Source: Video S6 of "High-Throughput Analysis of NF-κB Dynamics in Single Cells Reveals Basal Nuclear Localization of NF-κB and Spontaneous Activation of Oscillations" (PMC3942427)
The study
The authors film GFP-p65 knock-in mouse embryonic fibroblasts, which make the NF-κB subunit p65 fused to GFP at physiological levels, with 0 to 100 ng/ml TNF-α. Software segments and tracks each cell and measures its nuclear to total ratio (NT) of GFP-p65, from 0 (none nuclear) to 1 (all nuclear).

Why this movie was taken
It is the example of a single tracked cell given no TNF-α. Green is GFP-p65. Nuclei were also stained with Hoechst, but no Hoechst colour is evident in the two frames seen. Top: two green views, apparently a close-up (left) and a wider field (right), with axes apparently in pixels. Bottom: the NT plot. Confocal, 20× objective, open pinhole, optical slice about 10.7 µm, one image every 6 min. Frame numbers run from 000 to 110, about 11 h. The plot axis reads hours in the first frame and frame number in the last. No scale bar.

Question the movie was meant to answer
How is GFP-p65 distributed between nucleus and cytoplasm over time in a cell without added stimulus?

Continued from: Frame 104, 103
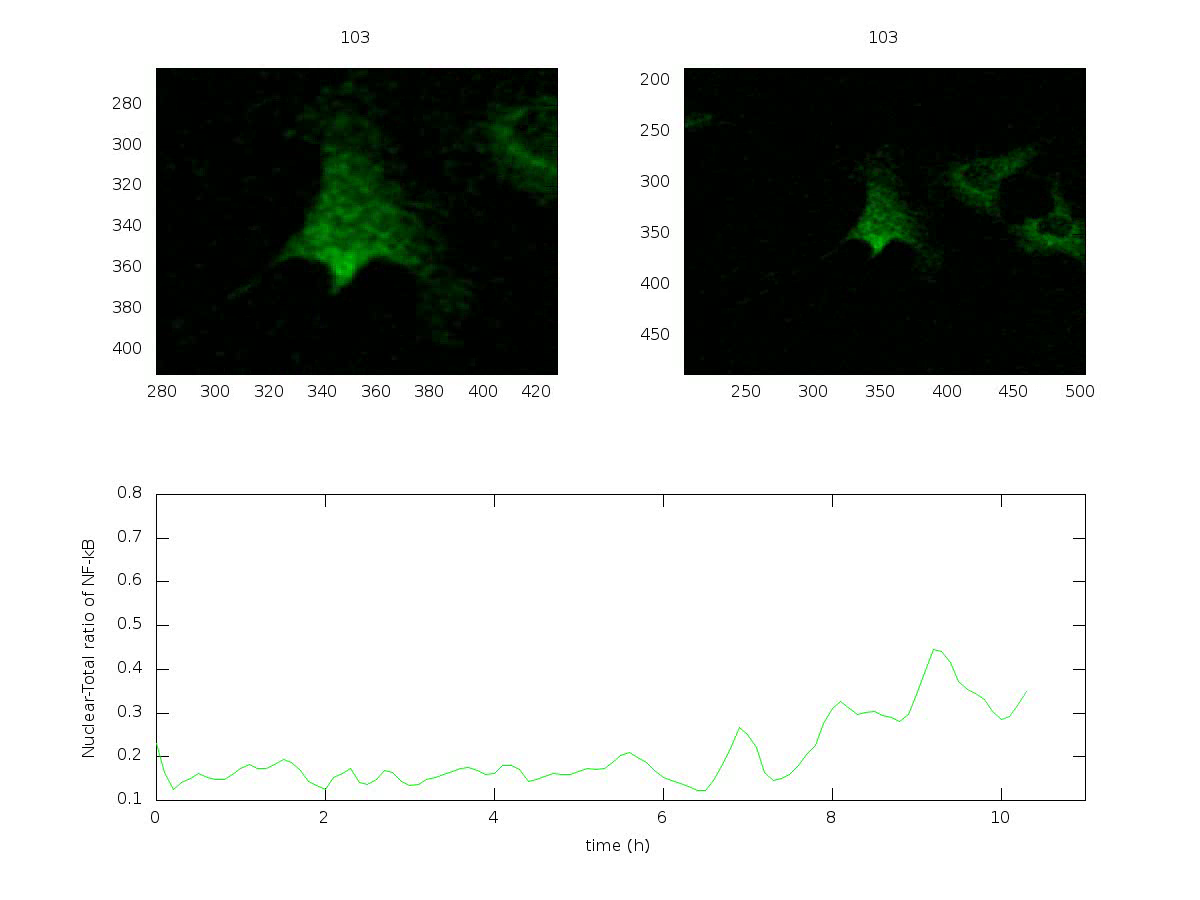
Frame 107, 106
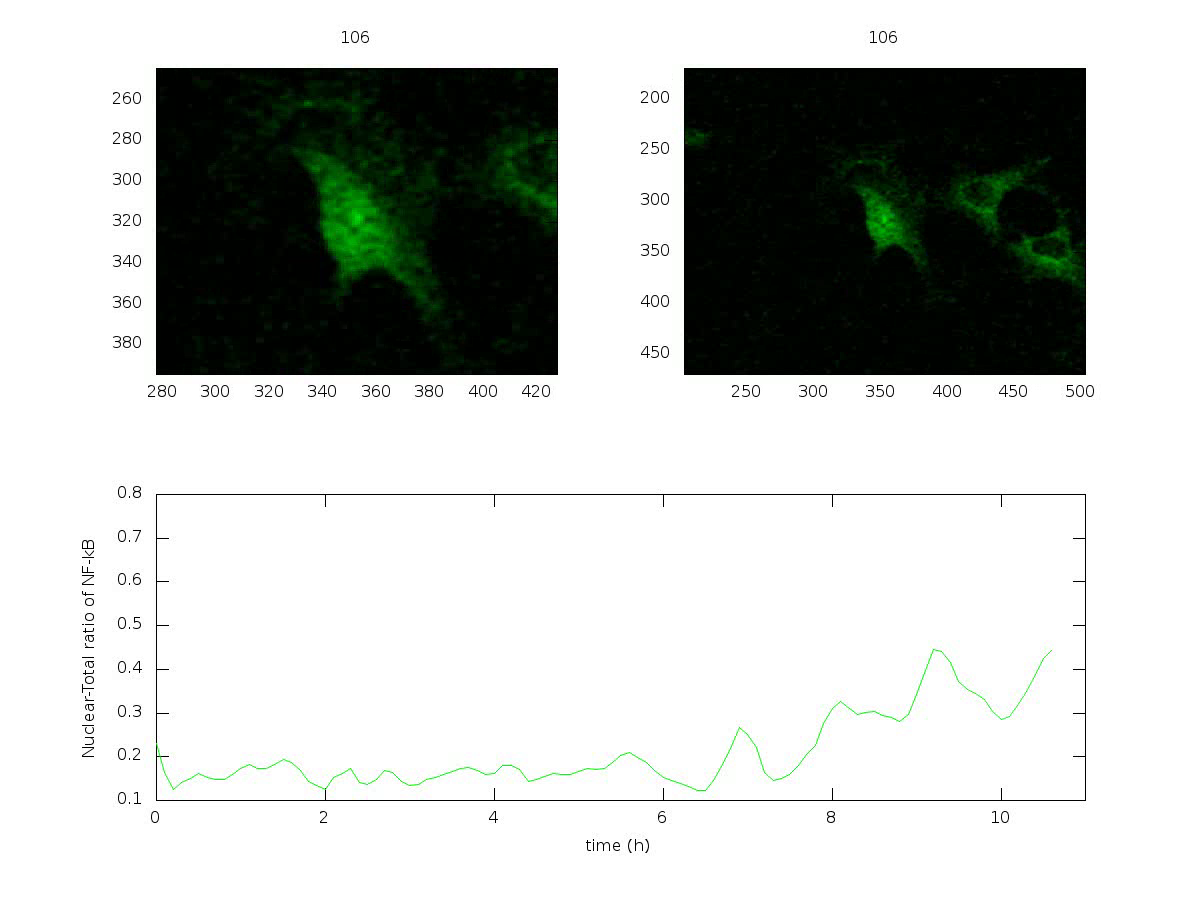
The fibroblast drives NT back to its earlier maximum, suggesting a second episode of p65 entry without added TNF-α. NT climbs from about 0.35 to 0.445 by 10.6 h, with a smaller last step. The brightest GFP-p65 moves from the recoiled tail at 103 to the middle of the body by 105 and 106, where nuclear p65 would lie. There it is about 1.75 times as bright as the surrounding cytoplasm, comparable with 093, although no sharp nuclear boundary or dark nucleolar spots appear to confirm that the light is nuclear. If p65 is returning, decay of newly made IκBα while basal IKK stays active could explain it. Two high rises about 1.4 h apart hint at delayed feedback, but do not establish oscillation. Both neighbours still exclude p65 from their nuclei.

The tail stub merges into the body by 104, and the side arm disappears between 104 and 105, probably as its adhesion releases. The body then narrows and brightens, which may exaggerate the later rise but not its start. It moves forward, behind a faint arc that is probably a thin leading margin.

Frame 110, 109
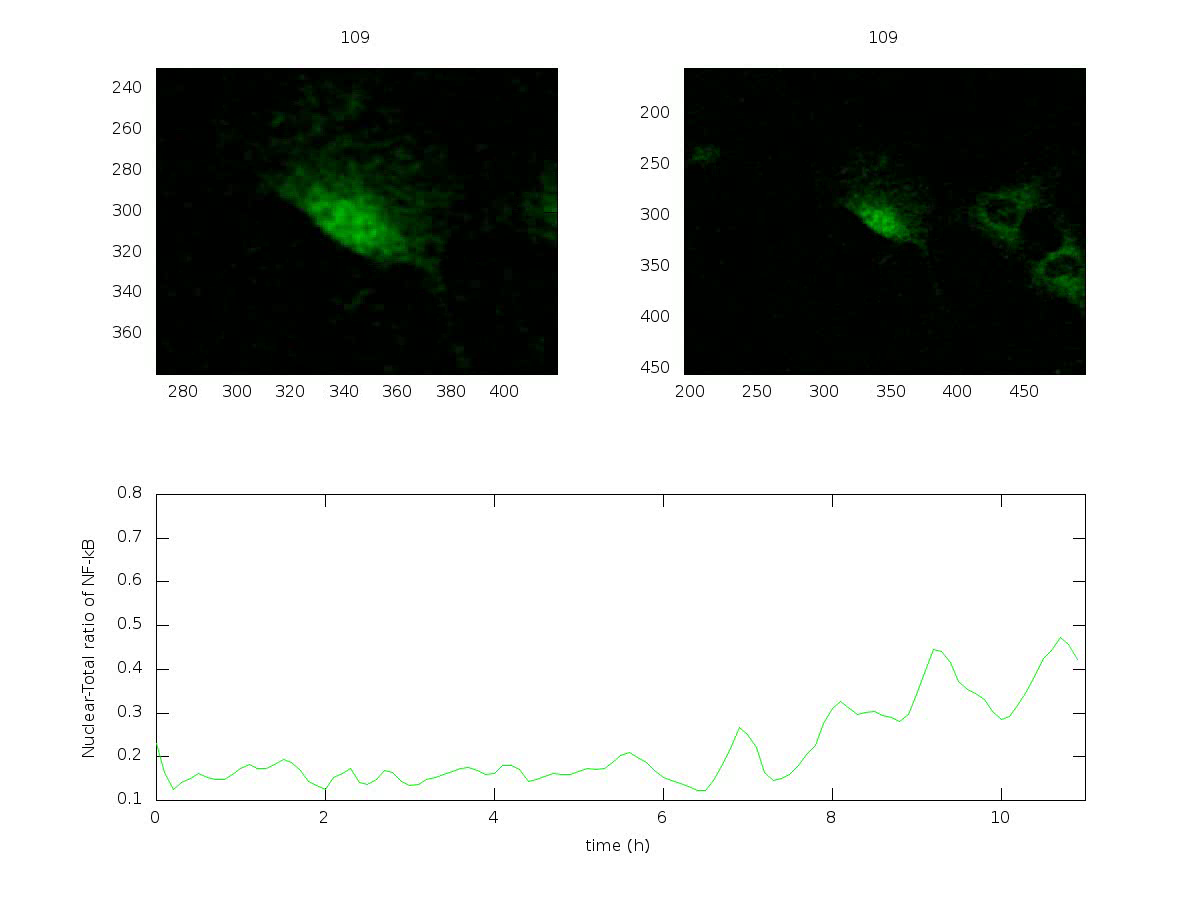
The fibroblast completes a second high rise in nuclear p65 and starts to reverse it, still without added TNF-α. NT peaks near 0.47 at 10.7 h, slightly above the first high peak, then falls to about 0.42 by 10.9 h. At clock 108 a compact, rounded domain containing darker spots, probably the nucleus with nucleoli, outshines the cytoplasm even more than at 093, by about 2.3 times. This strengthens the case for p65 re-entry, although NT has already begun to fall. By 109 the domain is dimmer and less distinct, consistent with export by newly made IκBα, but body flattening could contribute. The high peaks lie about 1.5 h apart. That matches the 90-minute interval most common in TNF-stimulated GFP-p65 fibroblasts in one study (PMC4798970), though another found a median period of 2.2 h (PMC2747007), and two peaks cannot establish sustained oscillation. Both neighbours still exclude p65.

The cell also draws in one of its two rear points and thins the other into a strand. Its probable nucleus advances more than half its length behind a broad, faint front.

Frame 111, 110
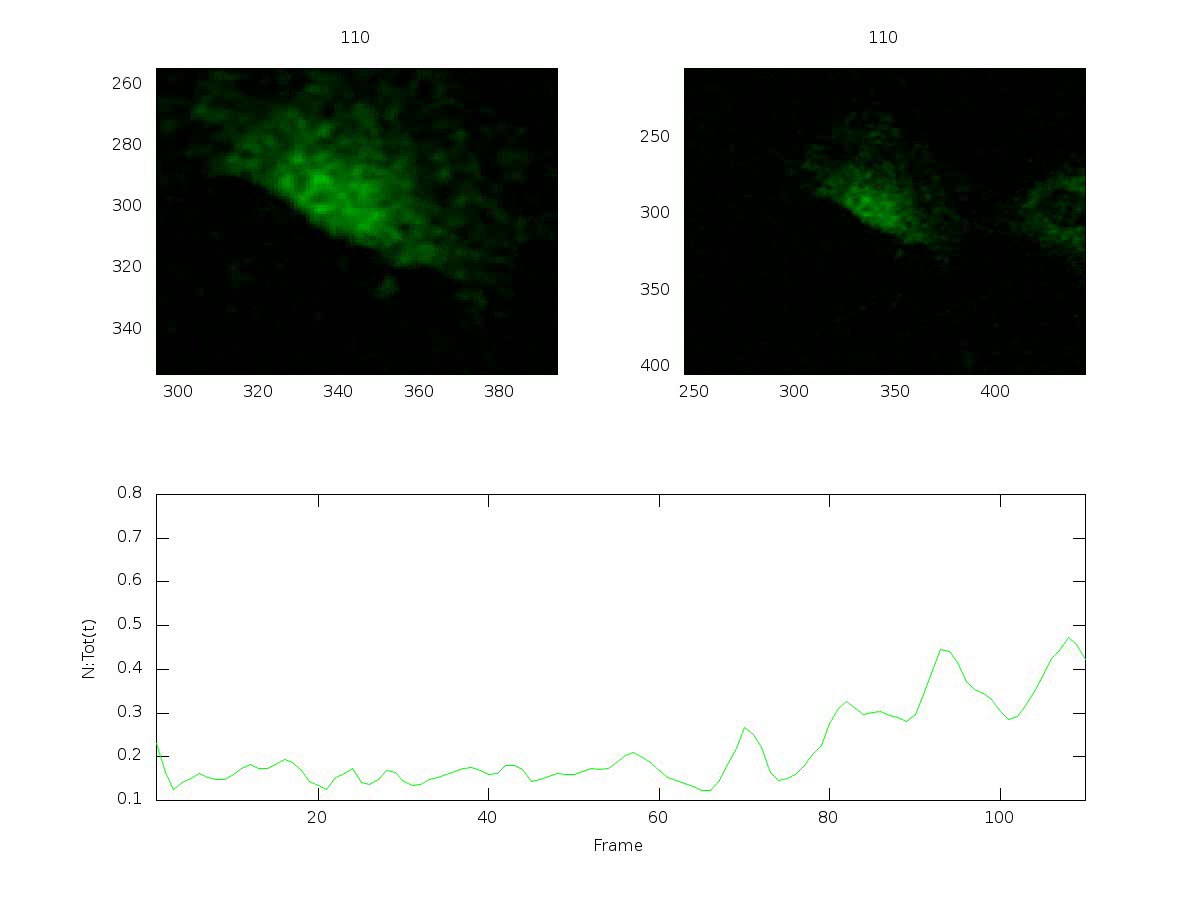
The fibroblast ends the recording with much of its p65 still apparently nuclear rather than restored to resting retention, although the last image adds no new NT value. The plot is only redrawn by frame number and still ends near 0.42, the value already reached at 109. The central domain stays roughly 1.6 to 1.7 times brighter than its surroundings, and no dark nucleus reappears. It dims by about a tenth, but so does the neighbour, so the last image gives no sign of further p65 export. That neighbour still excludes p65 from its nucleus.

The body shifts forward by about a third of a nuclear length, and the rear strand is no longer traceable, either released or too faint to see.

Overall, this unstimulated cell keeps p65 mainly cytoplasmic for about 6.5 h, then raises NT irregularly to two high peaks, comparable with the first peak of the paper's example non-oscillating cell given 1 ng/ml TNF-α. That supports spontaneous, cell-specific p65 entry, but one cell cannot identify its trigger or establish sustained oscillation.

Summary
In resting fibroblasts generally, IκB holds p65 in the cytoplasm. IKK signalling destroys IκBα, p65 enters the nucleus, and newly made IκBα later brings it back out. This unstimulated cell keeps p65 mainly cytoplasmic for about 6.5 h: its nucleus is usually dark, and NT stays near 0.12–0.21 after an initial 0.23. Meanwhile it extends and retracts arms, snaps in its tail at 2.7 h and appears to reverse polarity. NT rises briefly to 0.27 at 6.9 h, then retention returns by 7.2 h. From about 7.8 h the cell migrates rapidly while NT climbs to 0.325 at 8.1 h, when the nucleus is about as bright as the cytoplasm, and to 0.445 at 9.2 h, when it outshines the cytoplasm. NT falls to 0.285 at 10.0 h, peaks again near 0.47 at 10.7 h and ends near 0.42. IκBα feedback could explain the partial falls, but IκBα and IKK were not imaged.

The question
Without TNF-α, this cell keeps most p65 cytoplasmic for about 6.5 h, then shifts it irregularly into the nucleus. NT never reaches 0.5, but that does not make the response weak: the paper's example non-oscillating cell given 1 ng/ml TNF-α first peaks at about 0.445, and its example oscillating cell given 10 ng/ml at 0.54. The dark nuclei at 027 and 072 show retention clearly. The bright domains with nucleolus-like spots at 091–093 and 108 are the best evidence of entry; 101 shows partial recovery, and 110 ends without a dark nucleus. Exact NT values are less certain, because Hoechst is not visible and a thick optical slice mixes nuclear and cytoplasmic light while the cell changes thickness. One cell cannot show how common this is; an earlier study saw no translocation in untreated cells of this kind (PMC2747007).

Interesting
1. NT peaks at about 6.9, 8.1, 9.2 and 10.7 h, each higher than the last. This could be noisy IκBα feedback under rising basal IKK activity. I am fairly confident of the two later entries, but not of oscillation. Film many unstimulated cells for longer with a separate nuclear marker, with and without IKK inhibitor.

2. Late neighbours exclude p65 while this cell does not (099–109). Cell-specific IκB or IKK levels, or unequal sensitivity to secreted factors, could explain it; about 3% of unstimulated 3T3 fibroblasts secrete TNF-α (PMC3855823), so the cell might even stimulate itself. Light stress is less likely, given published imaging controls (PMC4798970). I am fairly sure of the difference, not its cause. Block TNF and IL-1 receptors, vary light dose, and stain IκBα after filming.

3. The nucleus moves less than its own length, net, between 2.7 and 7.2 h, then about six lengths by 10.1 h, as NT rises. Migration and p65 may be linked, or share a trigger. The timing is clear; causation is a guess. Inhibit IKK or myosin separately and measure both.

